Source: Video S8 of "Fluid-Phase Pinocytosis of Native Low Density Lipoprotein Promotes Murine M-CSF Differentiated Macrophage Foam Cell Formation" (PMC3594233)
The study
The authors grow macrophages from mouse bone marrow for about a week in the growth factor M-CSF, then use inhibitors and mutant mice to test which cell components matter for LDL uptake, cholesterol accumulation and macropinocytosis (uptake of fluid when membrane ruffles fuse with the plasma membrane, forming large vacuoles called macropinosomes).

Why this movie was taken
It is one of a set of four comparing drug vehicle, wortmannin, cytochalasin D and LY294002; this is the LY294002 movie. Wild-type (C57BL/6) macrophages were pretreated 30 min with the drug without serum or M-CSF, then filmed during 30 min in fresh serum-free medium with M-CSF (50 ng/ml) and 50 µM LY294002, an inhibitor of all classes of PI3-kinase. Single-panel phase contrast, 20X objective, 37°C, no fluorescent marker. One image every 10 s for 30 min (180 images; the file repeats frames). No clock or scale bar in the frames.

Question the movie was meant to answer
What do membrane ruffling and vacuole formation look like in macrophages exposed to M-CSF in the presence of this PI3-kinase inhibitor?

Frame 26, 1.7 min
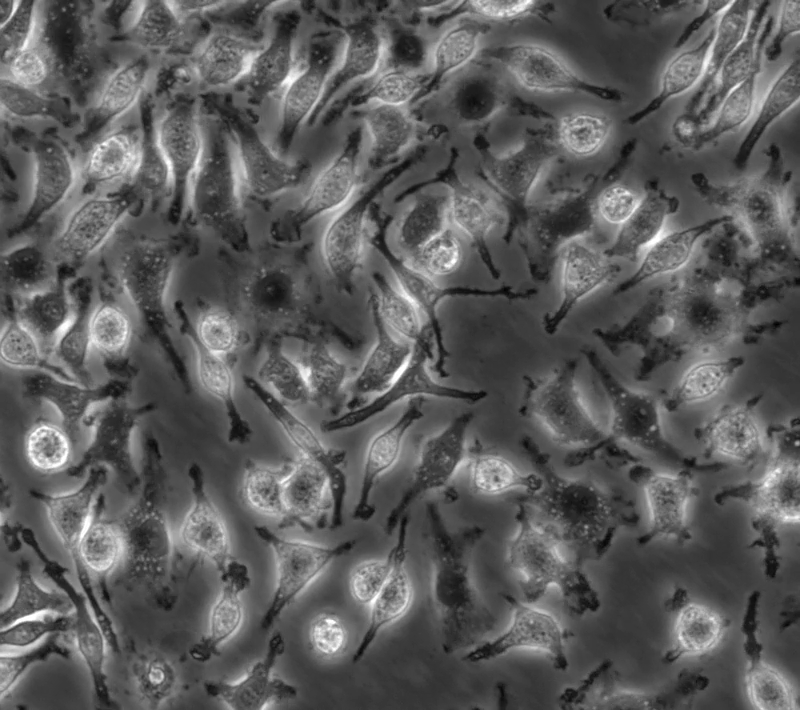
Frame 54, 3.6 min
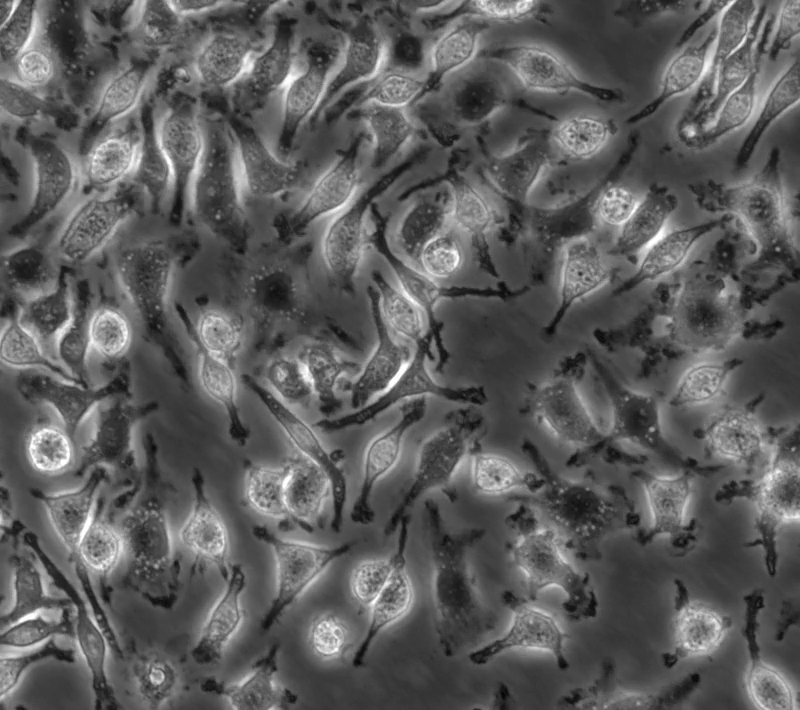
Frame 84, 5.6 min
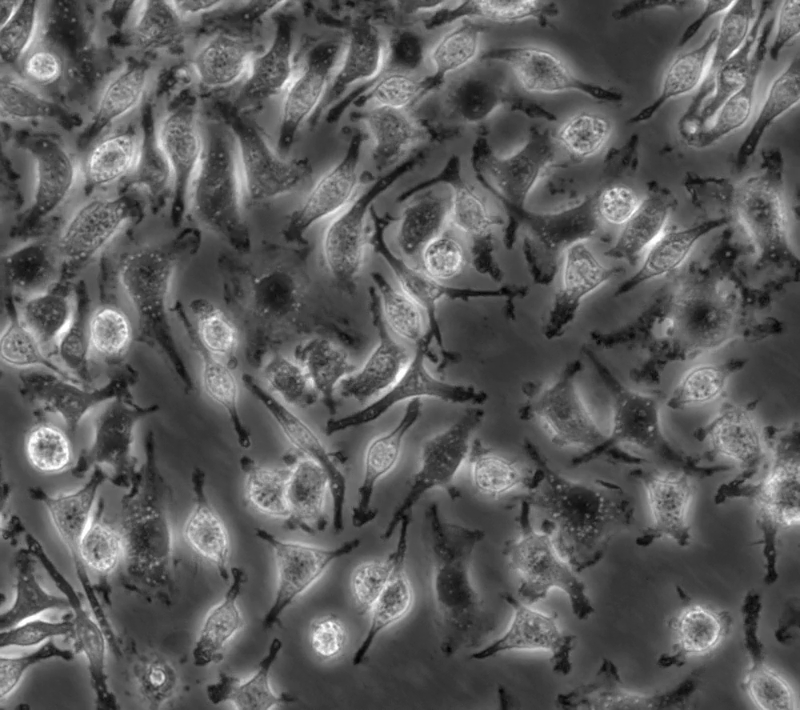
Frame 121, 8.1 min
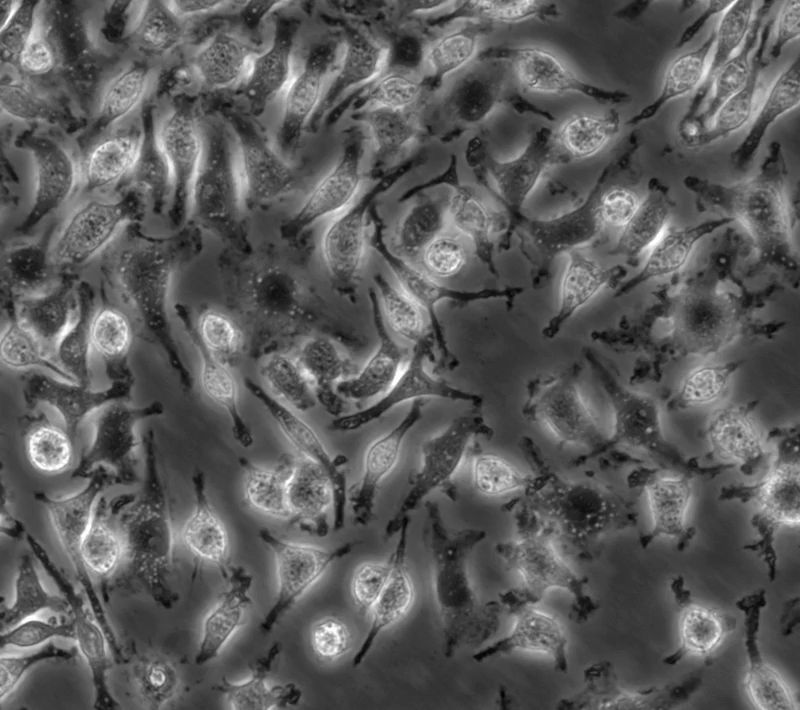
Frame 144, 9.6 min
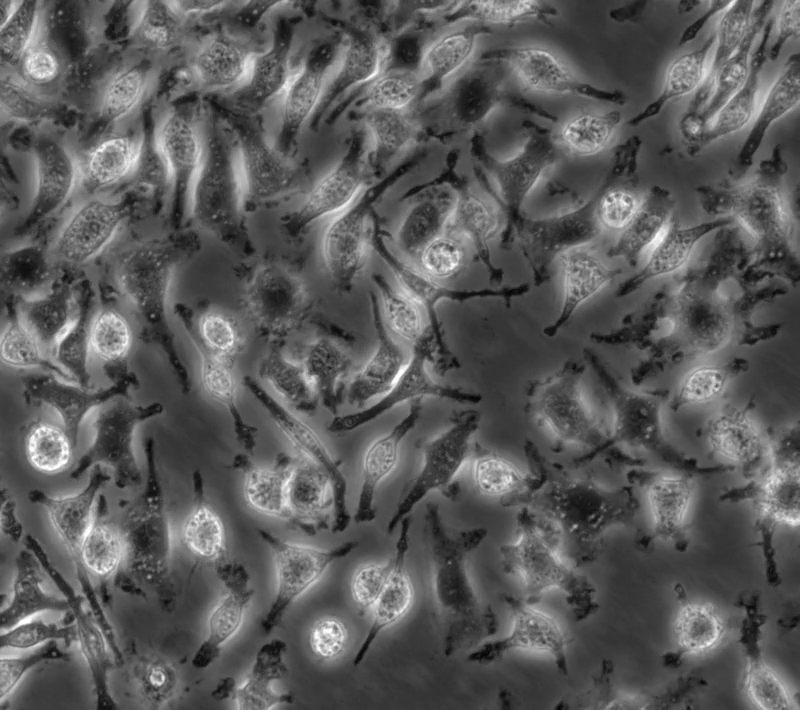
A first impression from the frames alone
One bipolar macrophage swaps its ruffling end back and forth at a roughly repeated interval. Seen in frames: the upper end is dense and folded at about 1.7 min and the lower end by about 3.6 min. The upper end is dense again at about 9.6 min and the lower end at 10.2 to 11.0 min. The 16.2 min panel may show a third upper-end ruffle. Each end therefore recurs after about 7 to 8 min, with the two ends out of phase. Known from other work: competing fronts that share a limited pool of active Rac, membrane or actin can alternate, and this does not always need PIP3. Inference: PI3-kinase block may leave a cell with two competing fronts and no means of stabilising one, so it oscillates instead of migrating. This would explain constant turnover across the field with little body movement. Two cycles in one cell are weak evidence, and chance is possible.

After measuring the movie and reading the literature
Macrophage ruffles its two ends in turn
With the PI3-kinase inhibitor LY294002 present, one spindle-shaped macrophage ruffled first at one end and then the other about every 8 minutes for half an hour; only 2 of 18 such cells took turns strongly and only this one did so regularly, and nothing shows that the drug was the cause.

A spindle-shaped macrophage with a ruffle at each tip has to settle which end leads. In this LY294002 movie one cell never settles: the upper tip ruffles, then the lower, then the upper again, to the end of the movie.

The limits come first. Of 18 bipolar cells measured in this field, 2 are strongly antiphase and only this one is regular at both ends. Dark folded area, the test the first reader proposed, leans the right way but is not significant, and texture shows nothing. A simple brightness centroid of the body does not follow the ruffles.

What carries the finding is ruffling measured as frame-to-frame change. The two ends are antiphase at r = -0.74, in both halves of the movie and for every region tried, and more so than any of about 1,200 pairings of ends from different cells. The difference repeats at about 8 min, with single intervals of 6.7 to 9.9 min. A blind scan ranks the pair second. When the body is tracked by its texture, it moves toward whichever end is active, r = 0.61. A second cell shows the same alternation and body response but too few cycles to give a period; a third pair, chosen as the scan's extreme, recurs near 9 min.

Two competing fronts are my best explanation for this cell. Competition and its shared resource are inferred; no marker was imaged. The step to PI3-kinase block as the cause is not supported. Wortmannin, another inhibitor of the same enzymes, gives 0 of 20 strong cells, and vehicle cells lean negative about as much as LY294002 cells. Spot pairs in the wortmannin movie are, however, as often antiphase as here, so its negative result is not secure either. With one movie per drug, a drug effect is neither shown nor excluded. Nor does one rhythm in 18 cells explain ruffle turnover across the field.

The source paper concerns macropinocytosis and LDL; Figures 4 and S5 and the passages read show no alternation. Elsewhere the behaviour has a name: seesaw oscillation of competing arms, simulated for macrophages and measured in endothelial cells, and out-of-phase lamellipodia in melanoma cells. This is a new case of a known kind, in one regular cell. The next step is many isolated bipolar cells per condition, with a PIP3 reporter.

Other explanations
1. Chance alternation of two independent ends. FOR: first noticed by eye; 3-3.5 cycles with uneven intervals; 1 of 18 cells regular; dark area and texture not significant; centroid does not follow. AGAINST: p = 0.002, both halves, below all of about 1,200 mismatched pairings, second in the blind scan, tracked body velocity agrees. About 20%.
2. Artefact (drift, focus, repeats, fixed regions over a rocking body). FOR: body rocks 3-4 px, so body motion can add to the motion signal. AGAINST: repeats removed; registered; a global change gives positive correlation; shifting and resizing regions keeps r at -0.43 or lower; alternation is visible directly. About 4%.
3. Neighbour-driven: the upper tip touches a cell that rounds up at about 8-12 min. FOR: contact visible. AGAINST: the alternation starts before and goes on after that, and the lower end has no such contact. Not tested by measurement. About 10%.
4. PI3-kinase block as the cause (a cause behind the seesaw, so not exclusive of it). FOR: the strongest cases are in the LY294002 movie. AGAINST: wortmannin 0 of 20, mean r +0.05; vehicle S5 mean -0.12 with 1 of 13 strong. But wortmannin spot pairs below -0.6 are, descriptively, no rarer (0.20% near, 0.14% far) than in main (0.09% near, 0.03% far), so absence under wortmannin is itself not secure. One movie per drug. About 8%.

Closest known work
Nearest: PMC12757058 (opened): bone marrow-derived macrophages and HUVEC on hexagonal adhesive networks. Same: competing arms show seesaw oscillations of protrusive activity. Differs: in the passages read the seesaw is measured in HUVEC and shown for macrophages in simulation; patterned networks; no PI3K inhibitor found in those passages. It cites Ron et al., Nat Phys 2024 (not opened).
PMC5436877 (opened): melanoma cells on post arrays; two lamellipodia at opposite ends oscillate out of phase, modelled by competition for limited GTPase plus matrix feedback. Differs: cancer cells, PI3K hot spots are the readout so PI3K is active.
PMC3261183 (opened): WASp-deficient macrophages have less persistent CSF-1 protrusions; no alternation in the passages read.
PMC10014943, PMC7380942 (search listing only, not opened): Rac/Rho oscillation models.
Left as new: a measured example, 1 regular cell of 18, in a macrophage without reported patterning and with LY294002 present.

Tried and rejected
Against the reading: dark area and texture not significant; brightness centroid does not follow activity, r = -0.13; 16 of 18 main cells not strongly antiphase and two positive above 0.2; wortmannin mean r +0.05 with one cell +0.73, GW2580 mean -0.01; hotspot pairing shows no excess of antiphase neighbours in main, median autocorrelation 0.17 versus 0.14 null. That pairing missed the target pair, so it is not a valid negative for antiphase; the dense scan recovers the target.
Dense scan, pairs below -0.7, near versus far: main 0.031% / 0.002%; wortmannin 0.027% / 0.010%; GW2580, S5 and S9 0.003-0.007% near. Wortmannin thus equals main for near pairs on this measure. Spots are clustered and crowded, so these are descriptive.
Body velocity versus activity, mean r: main 0.23 (12 cells), wortmannin 0.13 (16), vehicle 0.03 (9), GW2580 -0.07 (13): not taken as a drug effect; fixed regions, wide tiled vehicle cells, and wortmannin also positive.
Nine searches found no report of end-to-end alternation in PI3K-inhibited macrophages; open-access titles and abstracts only.

